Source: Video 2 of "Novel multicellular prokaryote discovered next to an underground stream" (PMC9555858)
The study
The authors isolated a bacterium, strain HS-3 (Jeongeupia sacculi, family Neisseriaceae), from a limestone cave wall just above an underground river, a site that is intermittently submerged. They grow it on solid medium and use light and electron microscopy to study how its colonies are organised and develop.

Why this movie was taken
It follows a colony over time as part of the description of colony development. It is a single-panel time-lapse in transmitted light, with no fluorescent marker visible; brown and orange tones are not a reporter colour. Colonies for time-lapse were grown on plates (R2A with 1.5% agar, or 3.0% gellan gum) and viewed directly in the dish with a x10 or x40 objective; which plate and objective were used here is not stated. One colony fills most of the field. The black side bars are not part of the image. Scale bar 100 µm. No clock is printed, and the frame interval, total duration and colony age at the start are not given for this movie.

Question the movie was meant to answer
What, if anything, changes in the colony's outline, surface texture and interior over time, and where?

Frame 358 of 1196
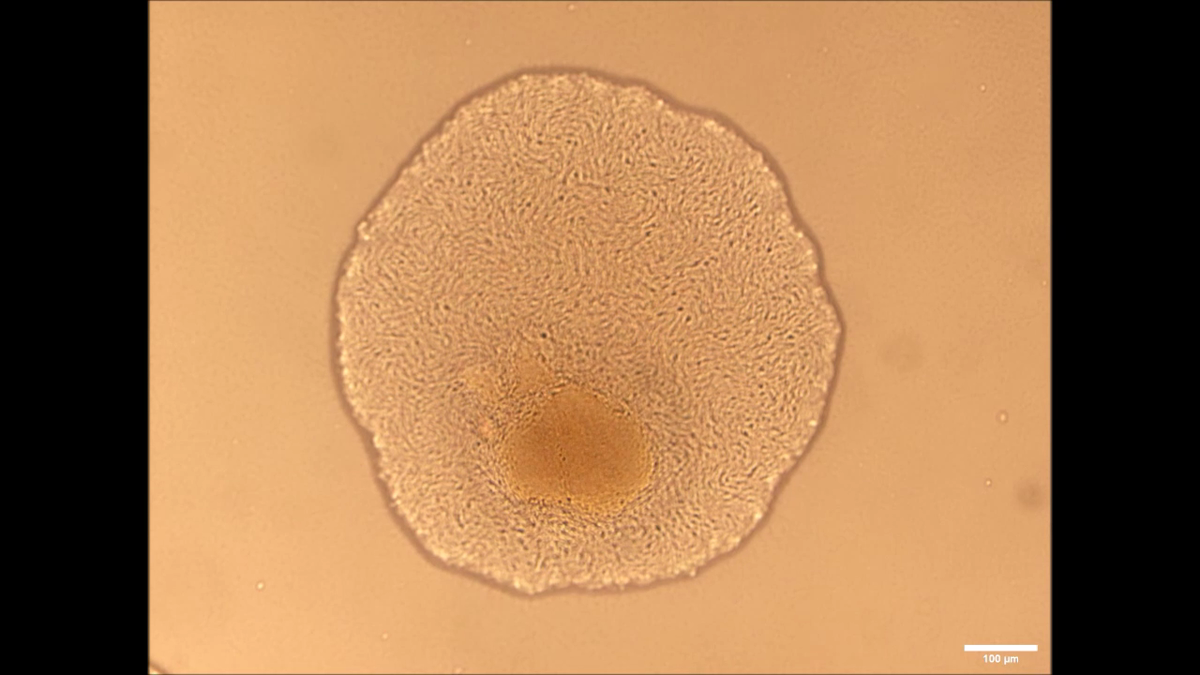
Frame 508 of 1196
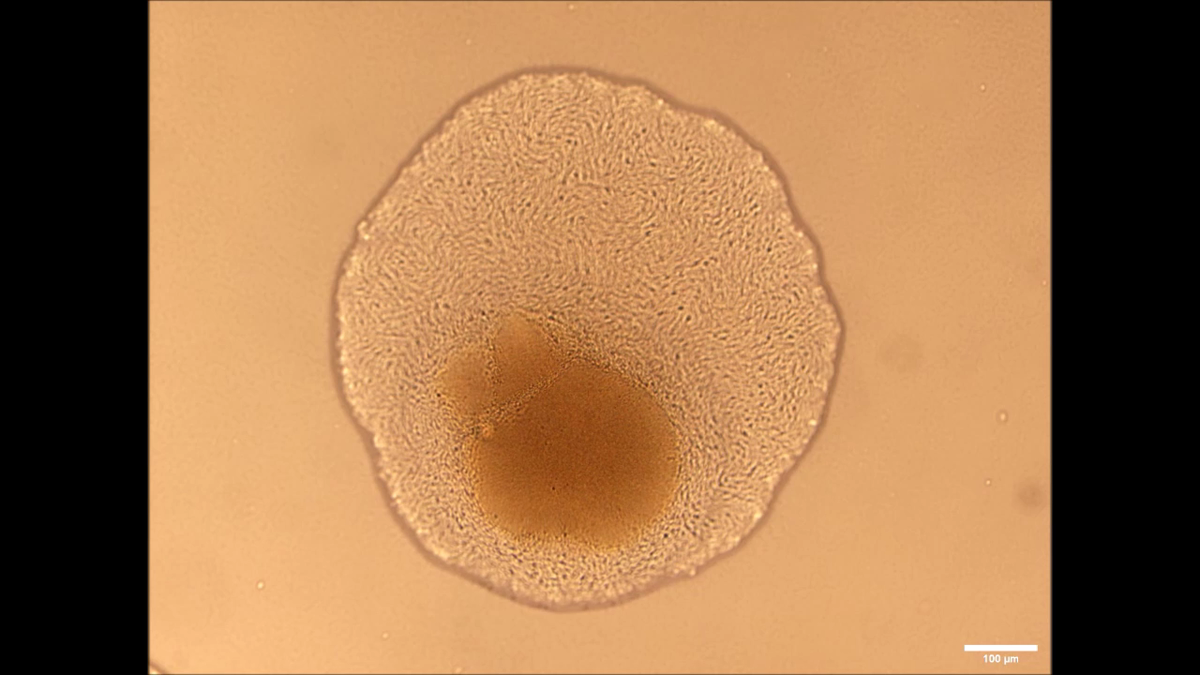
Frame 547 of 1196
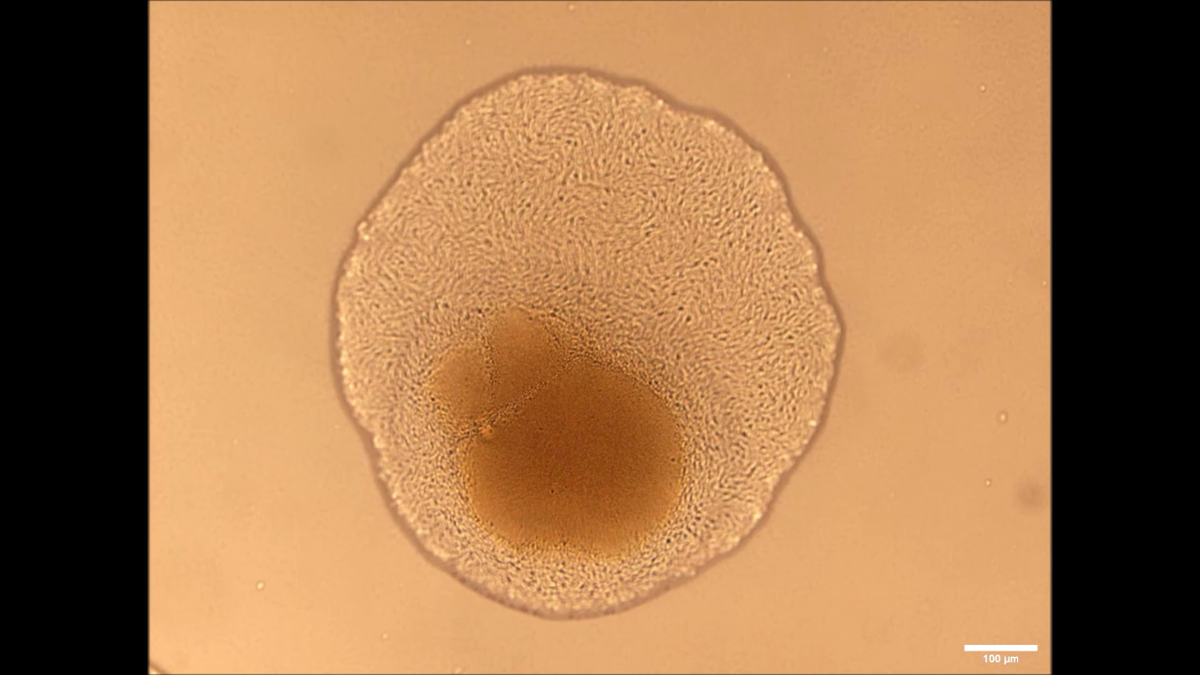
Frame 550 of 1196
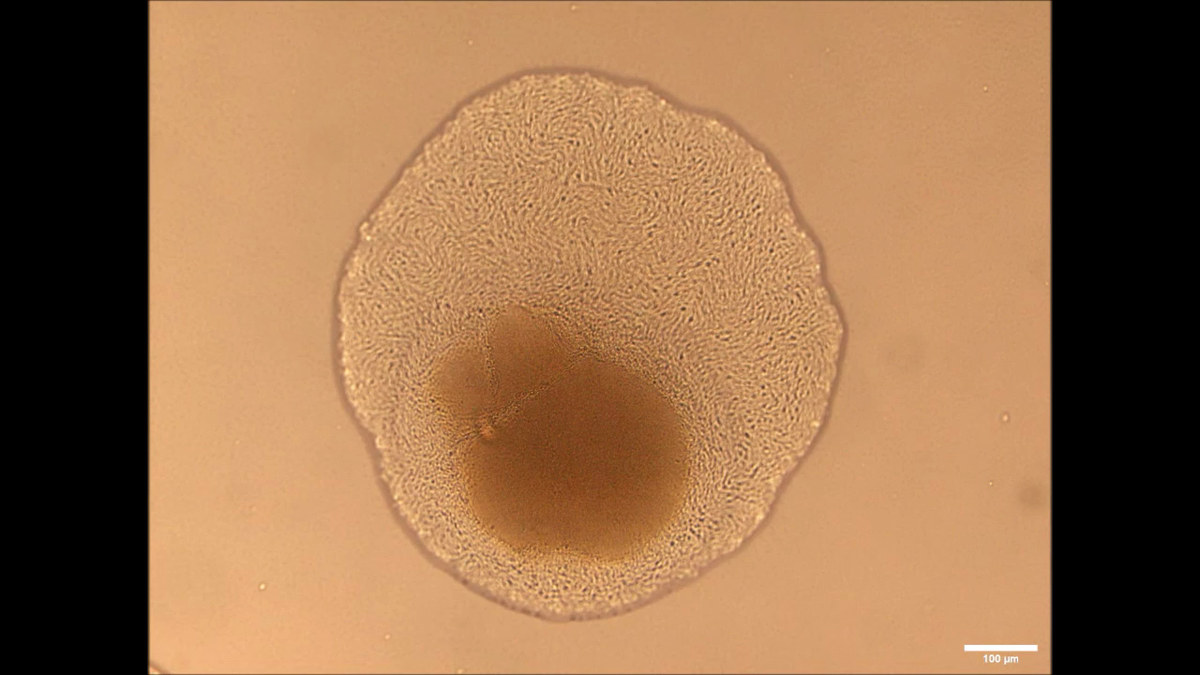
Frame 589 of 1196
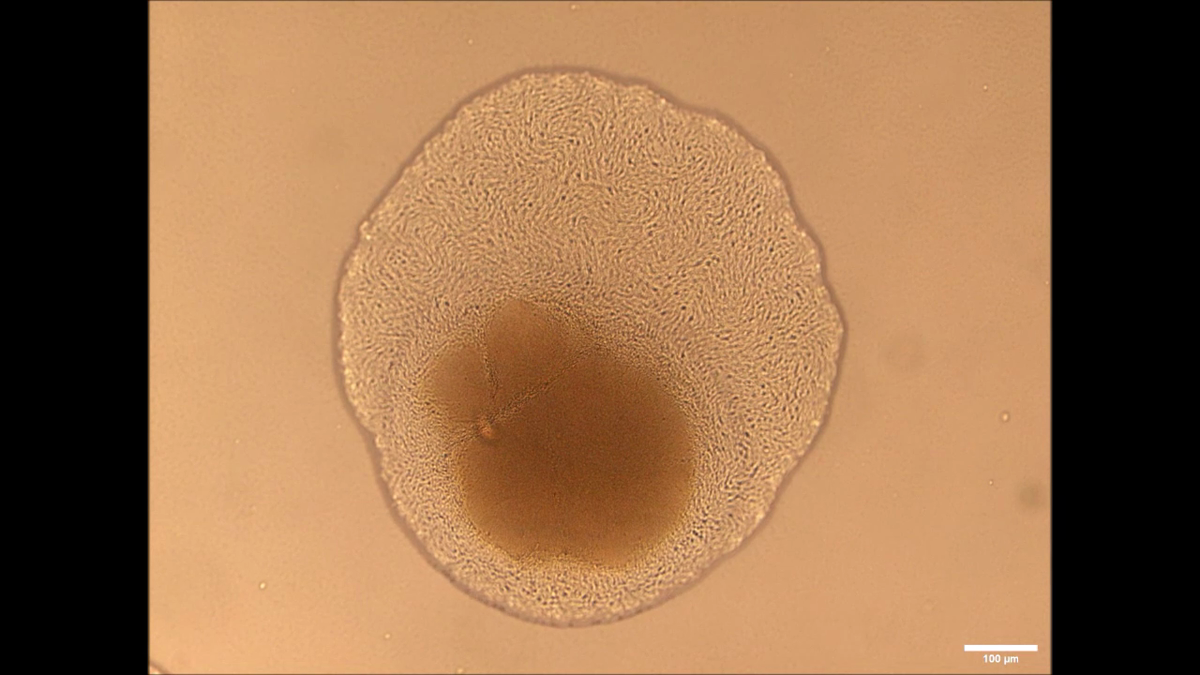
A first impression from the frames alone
Expanding domains stay separated by persistent three-armed seams of aligned cells. The two founding patches merge into one domain by about frames 208-239, but the later domains press against it for most of the movie without erasing their boundaries. Textured seams are continuous by about frame 443 and still traceable at 1192, and they lengthen as the fronts advance. Two arms run centreward and one edgeward from a nearly stationary junction. Crowded disordered cells would be expected to fuse or break a thin wall, so something probably makes these boundaries cohesive: long bundles lying along the seam, shared matrix, or a fold of the layer. The colony could thus be divided into compartments. The seams may instead lie only above a shared interior pool.

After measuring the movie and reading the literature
Stretched filament strips mark borders between inner domains
In one filmed colony of a cave bacterium, strips of the original filament layer caught between swelling pockets of short daughter cells are squeezed thin and stay as visible borders for many hours, but the film does not show whether they seal the pockets from one another, and the source paper already pictures such borders.

Limits first. This is one junction in one colony, and the tests that would decide the main idea, whether the seams divide the colony into compartments, cannot be run on it: there is no depth, no stain and no cutting. Two results count against sealed compartments. The two founding patches met and fused, and segmentation finds gaps at 613 and 1191 even at its strictest threshold, and more at looser ones.

What is seen is clear. Domains of short coccobacillus cells, smooth and increasingly dark, swell within a transparent filament sheet. Where three meet, three of three arms pass from ordinary layer texture to broad band to thin line, and remain traceable at the end. They are visible on both sides of a focus step. The junction, at a pale spot present from frame 1, shifts only about 10 µm from frame 415 onward.

The reader's details need narrowing. The seams do not start as aligned cells: none of three arms is axial above the null at 409-545. Later A clearly is, C mostly is, and B barely. Nor do they lengthen throughout. A and B stretched by 25% and 28% between 415 and 541, then changed by 1% or less over 751-919 while the dark region still expanded. Arm C behaved differently: it first shortened by 22%, then stretched until about 919, and stopped when its own front stopped. Sixty jittered starting lines and two flow settings agree, and undisturbed layer shows almost no strain in the first interval. I tested the idea that stretching causes the alignment and do not keep it: C was ordered by 613, before its main stretch.

The best account is a residual strip of filament layer, trapped and squeezed between pockets, then immobile. Its origin in the layer is seen. What holds it, filament adhesion, matrix, a fold or simply the end of local movement, is untested. The seam is about as dark as its flanks, which suits either a tall wall or a shallow strip.

The source paper's text, where read, does not discuss seams, but Figure 4B shows Nile-red partitions between green domains, with matching dark DIC lines, in at least two of four colonies. So the partitions are already in print, in more direct form. The other two movies cannot test them. Of other papers opened, the nearest, on chaining B. subtilis, has domain borders made by buckling in one population. What is left is a short time course: squeezing, early stretch in two of three arms, and arrest.

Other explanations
1) Superficial strip or groove over a shared interior. FOR: depth invisible; no pale strip in transmission; the published stack, of a colony with one large and one small cavity, shows a filament roof over a hollow. AGAINST: Figure 4B looks like partitions. 0.5; compatible with the residual strip.
2) Active cohesion or new shared matrix. FOR: arms survive 25-28% stretch and remain for many hours. AGAINST: the texture derives from the existing layer; A and B no longer deform after about 751, so lasting needs no special cohesion. Not tested. 0.15.
3) Fold or buckle. FOR: C shortens by about 22% before engulfment, and bands narrow, so compression is real; seams look ridge-like late. AGAINST: A and B lengthen, and the darkening coincides with the focus step. 0.25 as a contribution.
4) Focus, codec or overlay artefact. AGAINST: both sides of the focus step; coherent tracks. 0.02.
5) The pale spot anchors the junction. FOR: present at frame 1, nearly stationary. AGAINST: 1 case. Cannot tell.

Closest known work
PMC9555858 (source, opened): nearest. Same: filament partitions between coccobacillus domains, Figure 4B. Left as new: only the time course of squeezing, stretch and arrest in one colony.
PMC6533293 (passages opened): chaining B. subtilis; buckling and friction give aligned structures, kink bands separate domains. Differs: one chain-forming population, no remnant layer between pockets of another cell form.
PMC11416667 (passages opened): genealogical enclaves; interfaces are regions of orientational disorder and invasion. Differs from the late order in arms A and C.
PMC6170782 (opening only): adhesion promotes clonal mixing in E. coli.
PMC8481357 (opening only): small microcolonies merge into larger ones.

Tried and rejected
Withdrawn from my first version: that cells align because the strip is stretched (1 of 3 arms fits; C contradicts the order), and that all arms freeze while fronts advance (2 of 3; arm C stops with its front). Automatic seam-length marching was unstable (A 110-209 px after 545) and not used. Chained patch tracking matched poorly mid-seam before 625 (minimum r 0.41), so it was replaced by flow with round-trip checks, a null and jittered starts; one flow run returned nothing (34). First debris templates were featureless and redone (10, 13, 14). The alignment null region may clip the colony edge in its corners and was not redone; the synthetic strip is the cleaner control. Darkening at 631-633 rejected as biology.

